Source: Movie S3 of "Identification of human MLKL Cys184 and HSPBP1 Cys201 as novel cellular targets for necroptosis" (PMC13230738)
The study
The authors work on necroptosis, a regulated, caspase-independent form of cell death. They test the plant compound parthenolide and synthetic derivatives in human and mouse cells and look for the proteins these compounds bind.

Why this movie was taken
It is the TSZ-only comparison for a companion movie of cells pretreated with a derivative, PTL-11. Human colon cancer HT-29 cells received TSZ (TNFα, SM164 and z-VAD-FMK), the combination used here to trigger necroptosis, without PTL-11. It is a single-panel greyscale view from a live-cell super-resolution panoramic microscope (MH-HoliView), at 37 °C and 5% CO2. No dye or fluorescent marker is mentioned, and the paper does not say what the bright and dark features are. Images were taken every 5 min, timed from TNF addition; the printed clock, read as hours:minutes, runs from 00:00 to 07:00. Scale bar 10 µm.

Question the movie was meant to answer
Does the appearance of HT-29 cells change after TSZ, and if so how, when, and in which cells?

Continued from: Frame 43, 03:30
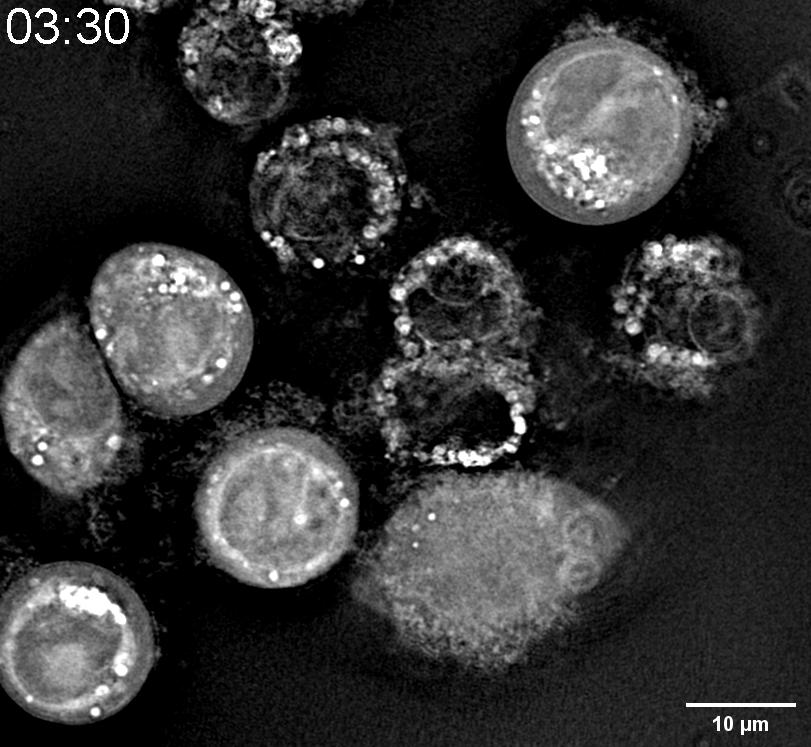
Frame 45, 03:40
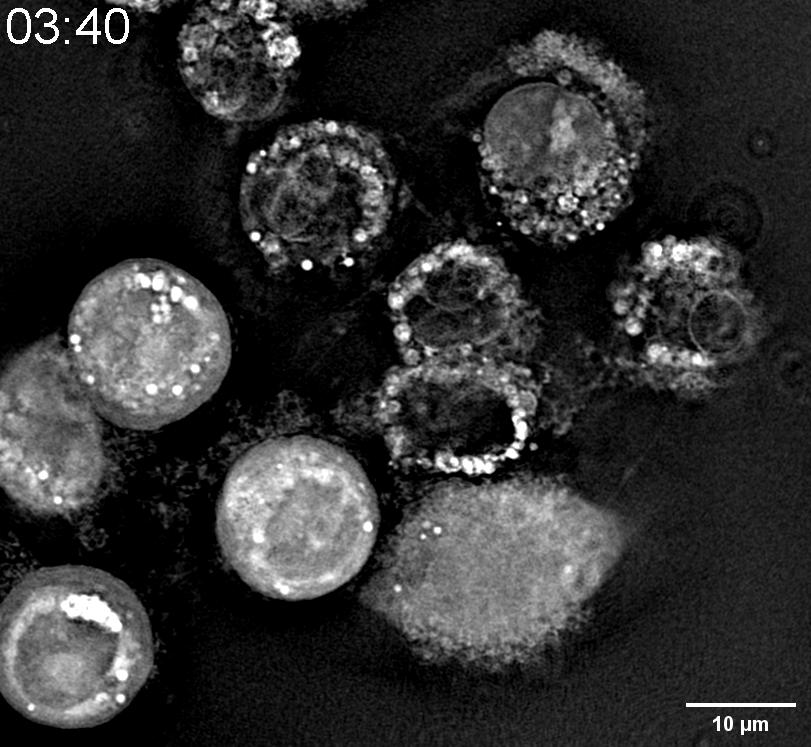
Lysis resumes after about an hour's pause: the large upper-flank cell, smooth-edged at 03:30, has lost most of its cytoplasmic contrast by 03:35. Clear margins had come and gone for well over an hour without much enlargement, and the rim dimmed just before the end, so a steady diameter did not mean safety; limited swelling or slow damage may precede failure. Soluble protein has probably escaped through the ruptured membrane, leaving a mass of vesicles and bright spheres on one side of the nucleus and a grainy, probably adherent remnant on the other.

The nucleus keeps a smooth envelope, a bright nucleolus-like body and much of its contrast through 03:40. Chromatin and large nuclear complexes are probably retained better than cytosol, at least initially; it shows no apoptotic fragmentation.

Five cells remain dense. The cell beside the small neighbour rounds again, while the lower rounded cell shifts about 2 µm toward the former crescent and its nucleus appears off-centre, suggesting rolling. The rings at the crescent's tip largely fade by 03:35, making lasting vacuoles less likely.

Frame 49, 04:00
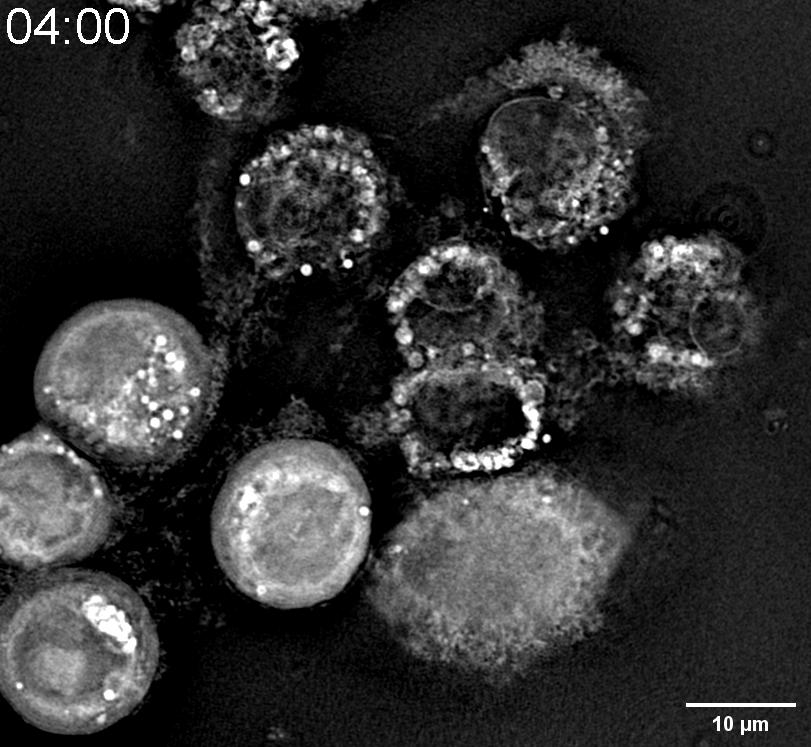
None of the five dense survivors lyses in these 20 minutes, but one shows that a membrane bulge can be reversed. The lower rounded cell carries a smooth, organelle-poor bulge on the side away from the former crescent at 03:50; it is smaller by 03:55 and largely gone by 04:00. The cell has probably re-formed actomyosin cortex under the detached membrane and pulled it back, which needs a cell that still holds pressure and ATP. Blebbing therefore need not lead straight to ballooning, although partial rolling could hide the bulge.

The newest corpse keeps emptying more slowly inside its nucleus than in its cytoplasm: the nucleus and its nucleolus-like body fade mainly after 03:50 while the envelope persists, so the earlier retention was temporary.

The cell above the small neighbour widens slightly, from about 15 to 16 µm, with fine dark speckling by 03:55; mild swelling is possible. It then rolls, bringing its nucleus into view. The small neighbour shifts about 6 µm toward the lowest cell and rounds up.

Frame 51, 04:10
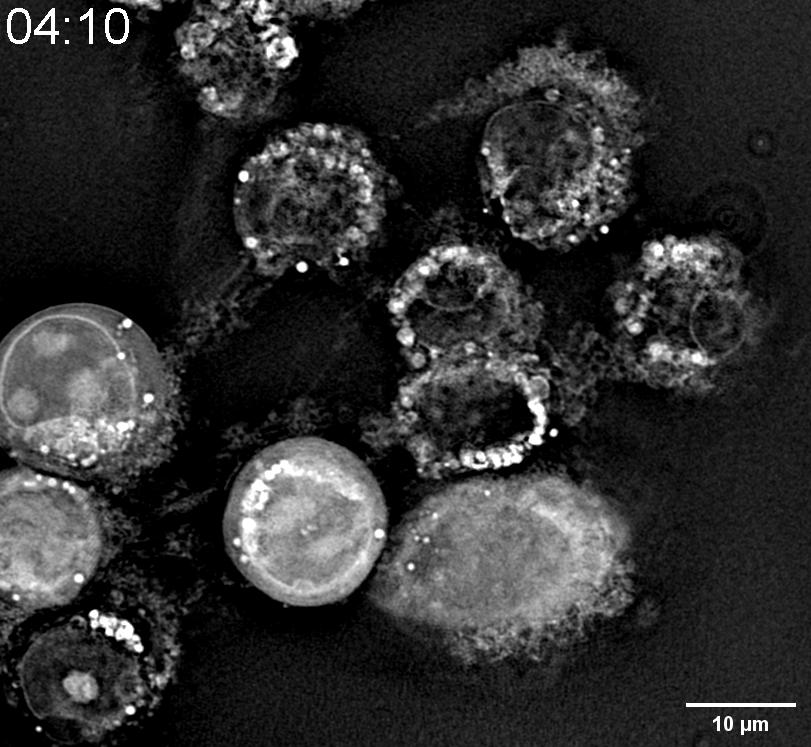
The lowest cell of the far-side trio lyses, leaving four dense survivors. At 04:05 it is still smooth and round, though paler than the other survivors and with a clear rim, so water may already have diluted its cytosol. By 04:10 its cytoplasm and nucleoplasm have lost most of their contrast, again in under one interval, which fits soluble protein escaping through a failed plasma membrane. The envelope, the tight sphere cluster and a compact nucleolus-like body remain; earlier corpses suggest that this nuclear body may fade too.

The uppermost cell of the trio moves about 4 µm away from the upper corpse, mostly after 04:05, while its nucleus comes into view with a smooth envelope and several nucleoli. Its cytoplasm and nucleoplasm look paler, and it widens from about 16 to 17 µm after 04:00, so water entry and early dilution are likely, although rolling may add to the paling. The small neighbour shifts about 3 µm toward the new corpse and stays dense.

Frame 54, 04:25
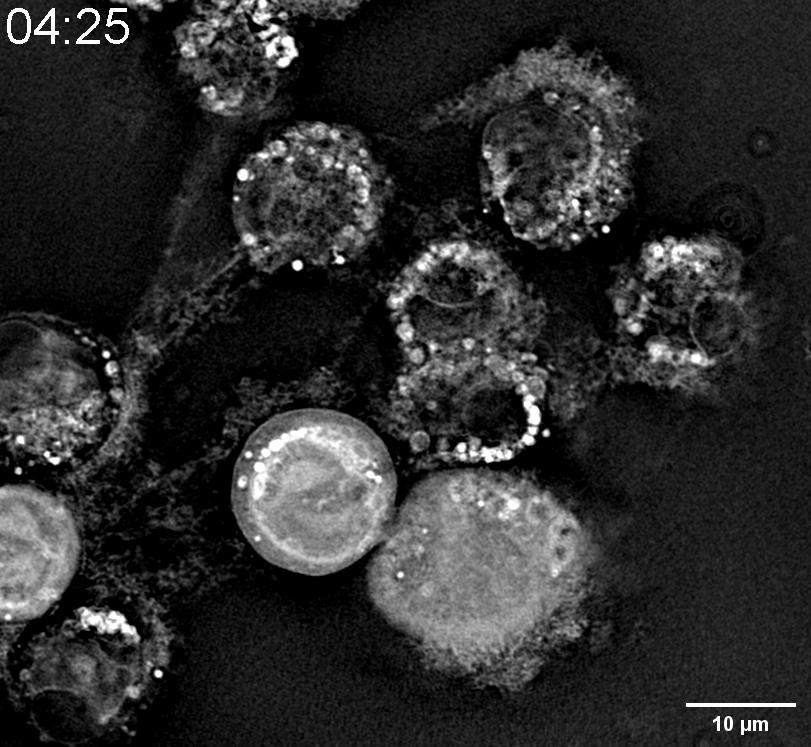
The uppermost cell of the far-side trio lyses only 5 min after its neighbour. Most of its remaining cytoplasmic contrast is gone by 04:15, and the cell body draws away from a grainy, probably adherent remnant, leaving spheres along the gap. Its paleness at 04:10 was therefore probably early dilution rather than an effect of rolling. The short delay could be coincidence; two cases cannot show that one death promoted the next. Nucleoli remain distinct at 04:15 and then blur, and the nucleolus-like body in the lowest corpse fades from 04:20, so nuclear structures again outlast the cytosol only briefly.

Three cells stay dense. The former crescent shortens from roughly 23 to 20 µm, mostly after 04:20, losing its pointed ends as its last spread contacts probably give way; spheres and small dark vesicles come into view along one side. The lower rounded cell moves about 3 µm and shows a clearer rim, but stays near 15 µm wide, so swelling is not shown.

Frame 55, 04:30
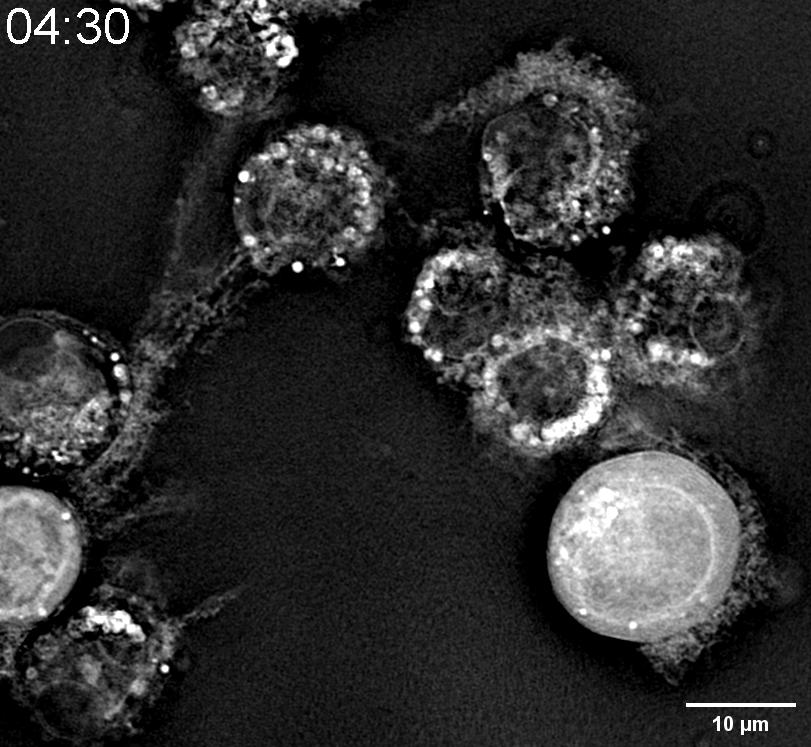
The middle of the former island abruptly loses its anchorage. The former crescent rounds into a smooth sphere about 17 µm wide and lies some 15 µm farther from its old neighbours, still trailing a grainy fringe. That fringe and its larger size favour this identity, though one 5 min step leaves some doubt. The lower rounded cell has gone from view without leaving a corpse, so it probably floated off; its fate is unknown.

The lower corpse shifts about 6 µm the same way and the central corpse appears turned, while the upper and outer corpses hardly move, which rules out stage drift. Fibrous remnants between the two sides also vanish, and strands now end near the far-side corpses. A shared mat of adhesion remnants probably tore and recoiled under residual tension, although local flow could also have peeled it away.

The moved cell keeps dense cytoplasm and a smooth nuclear envelope, so detachment did not visibly lyse it. The small neighbour also stays dense.

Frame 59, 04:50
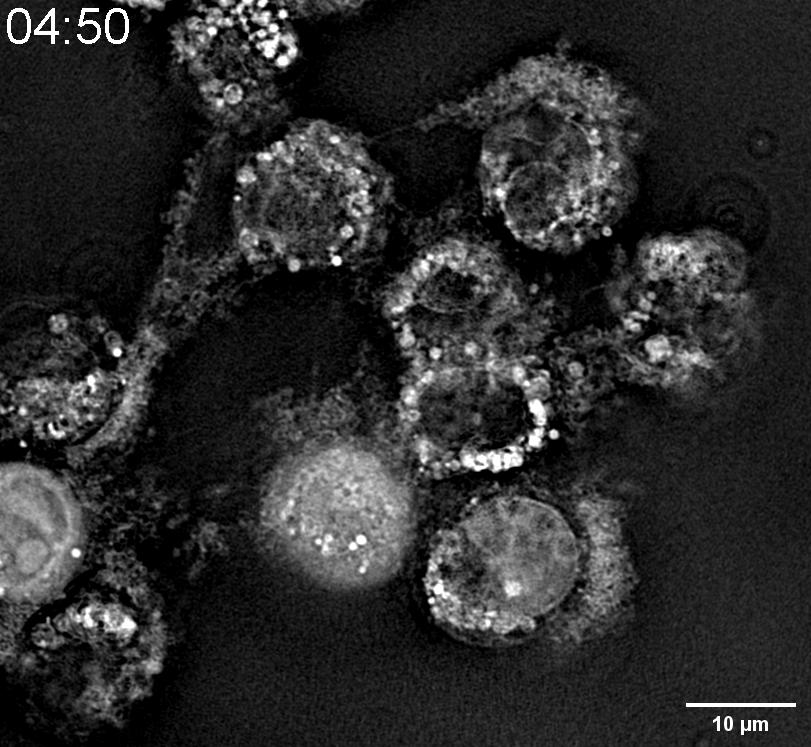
The former crescent lyses, after losing its anchorage but not its integrity. Still dense and about 17 µm wide at 04:40, though with hollow vesicles and a slightly paler edge, it loses most of its cytoplasmic contrast by 04:45, again without clear ballooning. Soluble protein has probably escaped through a failed plasma membrane, while the nucleus keeps its envelope, much of its contrast and a nucleolus-like body, and the grainy adherent fringe separates. In the uppermost far-side corpse, the nucleus fades mainly after 04:40, repeating the delayed nuclear loss.

The lower rounded cell probably was only lifted out of focus: a blurred body appears beside the lower corpse at 04:35 and sharpens by 04:50 into a dense cell, although an exchange of identities remains possible. Meanwhile the former crescent drifts back roughly 13 µm and the lower corpse about 6 µm, mostly by 04:45. This reversal makes simple recoil from a tear less likely, favouring a loose, partly tethered mat moved by flow and resettling. The small neighbour also stays dense, leaving two visible survivors.

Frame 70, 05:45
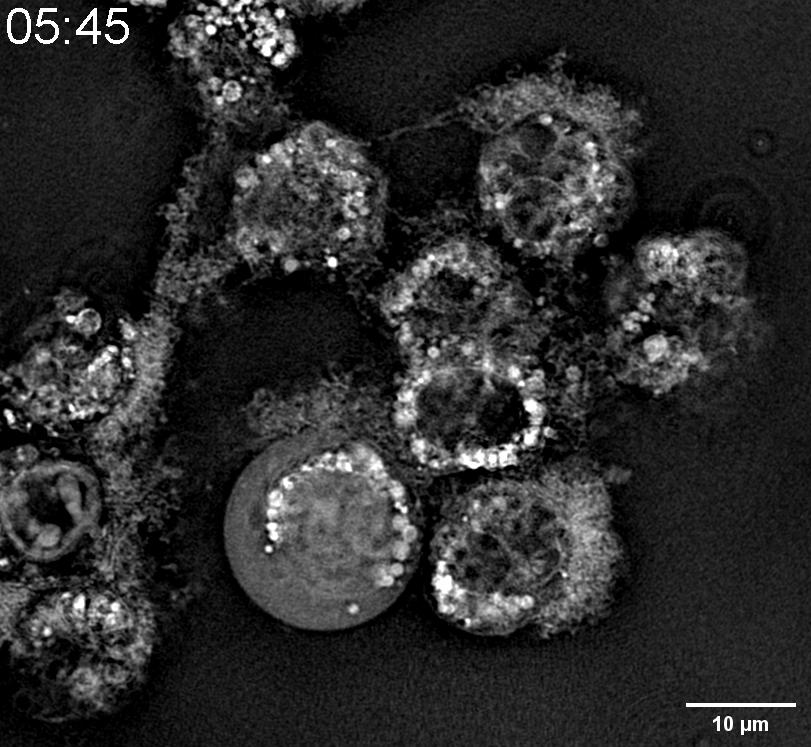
The last dense cell beside the corpses, probably the lower rounded cell, swells oncotically but has not yet ruptured. It sharpens by 05:00, then widens from about 15 µm to almost 18 µm by 05:45, roughly a 1.5-fold volume gain if it is spherical. A uniform, organelle-poor rim expands and dims while bright spheres stay in an arc around the nucleus, so water is probably following ions inward and diluting cytosol that the membrane still holds. This swelling is slower than in the earlier ballooned cell, which suggests a smaller leak or partial membrane repair.

The small neighbour lyses between 05:35 and 05:45. Its cytoplasm pales beforehand, with a clear rim by 05:35, consistent with dilution or partial leakage. By 05:45 both cytosol and nucleoplasm are largely gone, leaving an envelope about 9 µm across with dense, nucleolus-like bodies against it. Its nucleus thus empties faster than in several earlier corpses; the former crescent's nucleus fades mainly by about 05:20. One visible survivor remains.

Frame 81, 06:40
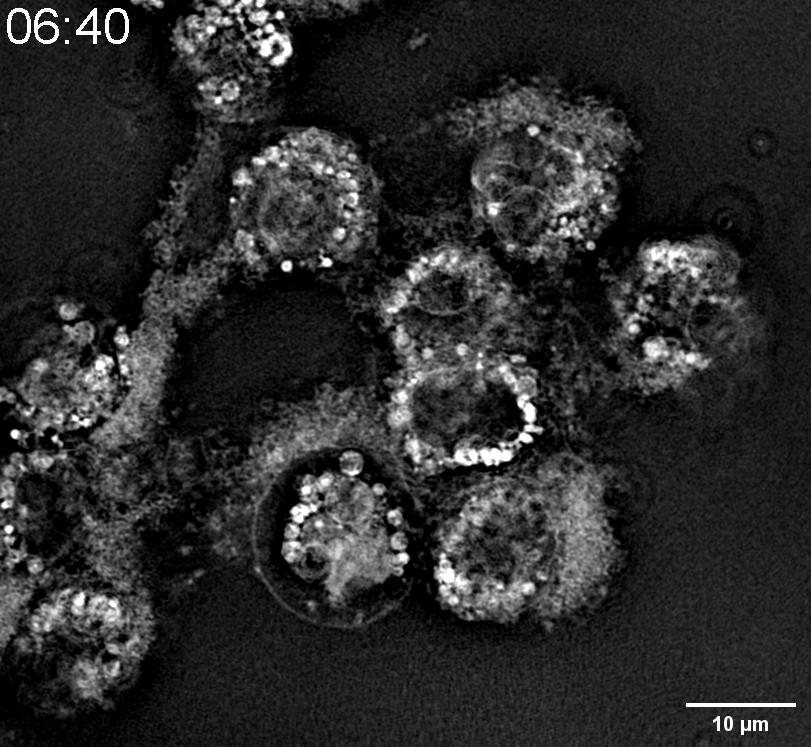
The last surviving cell completes oncotic death, so no dense, intact cell remains in view. It first keeps swelling, from about 18 to just over 19 µm by 06:10, while its nucleus and organelles contract into a compact, off-centre mass by 06:05. The cytoskeletal links holding them to the membrane have probably failed. The clear rim dims steadily through 06:20, then loses most of its remaining contrast by 06:30, as expected when soluble protein escapes.

By 06:40 a thin, nearly closed plasma-membrane outline persists, shrunken to about 15 µm around an emptied space. Leakage through limited pores or a small tear would release pressure and let this ghost contract; wholesale membrane fragmentation is unlikely. The central mass retains contrast, but its lower edge becomes ragged and a dark cavity opens beside it, suggesting nuclear or organelle breakdown after leakage.

In the small neighbour, the envelope blurs by 05:55 and the nucleolus-like bodies fade by about 06:20, so they too prove transient.

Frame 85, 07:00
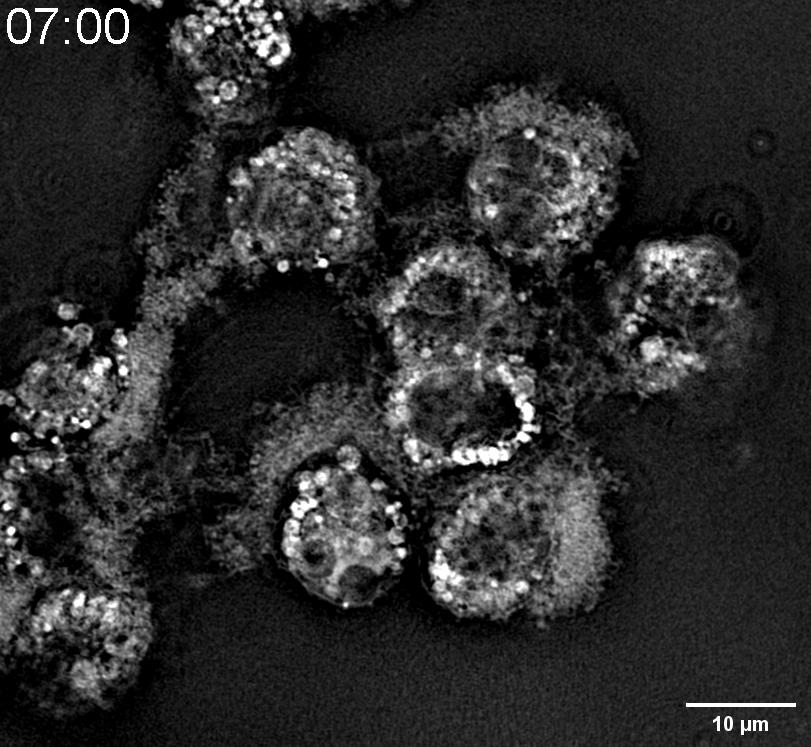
The last cell's ghost keeps deflating after its contents have leaked: its nearly closed membrane shrinks from about 15 to 12 µm, mostly by 06:50, then levels off as it meets the organelle mass. If the ghost is spherical, that halves its volume, so water is leaving through a leaky membrane that still holds together. A lipid bilayer can recoil by only a few percent, so the surplus has probably folded, been shed or collapsed onto the organelles; the more distinct lower outline, with a bright bead, would suit folding. Any cortex left could help pull it in. The dark cavity in the mass becomes a rounded compartment beside a smaller one, perhaps dilated ER or nuclear envelope.

The other corpses barely change, and no dense, intact cell remains in view. Visible lysis in the island thus ran from about 01:35 to 06:30, always after rounding. Clear rims or slight widening came first in most cells, but prolonged ballooning in only some. This fits asynchronous necroptosis, but the movie alone cannot establish MLKL or exclude light damage.

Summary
TSZ steers TNFR1 signalling toward death: SM164 depletes cIAPs and z-VAD blocks caspases. In other work, RIPK1 and RIPK3 then activate MLKL, which permeabilises the plasma membrane. Here eleven HT-29 cells began as a cohesive island with smooth nuclei and textured cytoplasm. One cell blebbed and rounded up by 00:40, and most cell contacts loosened from 01:00 to 01:25, without visible lysis in the island; a cell at the field's edge had probably lysed by 01:20. The first island cell lost its cytoplasmic contrast by 01:35, probably as soluble protein escaped. Ten more followed singly or in small clusters: two by 01:45, two at 02:25–02:30, then, after an hour's pause, others from 03:35 to about 06:30. Most carried clear, organelle-poor rims beforehand and some widened by about 1 µm; one ballooned for at least 20 min and the last for over an hour. Except in the last, most cytoplasmic contrast usually went within one 5 min step. Nuclear contents faded during or after cytosol loss, without apoptotic fragmentation. By 07:00 only corpses, vesicles, bright spheres and adherent remnants remained in view.

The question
The movie clearly shows that appearance changes after TSZ. All cells in the island rounded or retracted, then every one lost its dense cytoplasm, at very different times. Frames at 00:00 and 01:10 show the island before and during dispersal; 01:30–01:35 shows the first island lysis, 02:05–02:30 ballooning then rupture, 03:35 the resumption, and 05:45–06:40 the last death. One cell's identity is uncertain around 04:30, when it left focus or view. The same paper's other movies help with the cause. A second TSZ movie repeats dispersal, then lysis from about 02:00. Cells given TSZ after parthenolide or PTL-11, also imaged every 5 min, keep dense cytoplasm for 6 h and over 7 h, and one divides. Imaging light alone is therefore an unlikely killer if illumination was alike. The sequence fits necroptosis, but without an untreated control, death marker or MLKL readout it cannot prove the pathway.

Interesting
First, loss of cohesion came before lysis, in most cells by about half an hour to five hours. It may be a separate, earlier TSZ response, or it may prepare the membrane: in other work, disturbing junctional ZO-1 sensitised epithelial cells to necroptosis (PMC7305196). The order is clear, the cause uncertain. E-cadherin and myosin reporters, with TNF alone, vehicle and RIPK1 or MLKL inhibition, would separate these. Lysis from 01:35 is also earlier than the 4.5 h or more reported for HT-29 cells with a related trigger (PMC7305196), so dose or conditions may matter.

Second, swelling varied widely, and clear bulges came and went in several cells, including one survivor between 03:50 and 04:00. Cells may differ in MLKL load at the membrane or ESCRT-III repair. I am confident about the variation but only moderately about bulge reversal, because cells rolled. Faster three-dimensional imaging of MLKL, CHMP4B and a death dye would test it.

Third, several nuclei kept contrast for 10 min or more after cytosol loss, and the last cell's membrane ghost shrank without disappearing. The plasma membrane may leak through limited openings, as in the single-site blowouts seen in other HT-29 work (PMC7305196), while the nuclear envelope delays emptying. Confidence is moderate; tracking cytosolic and nuclear fluorescent proteins of different sizes, plus a membrane dye, would test it.

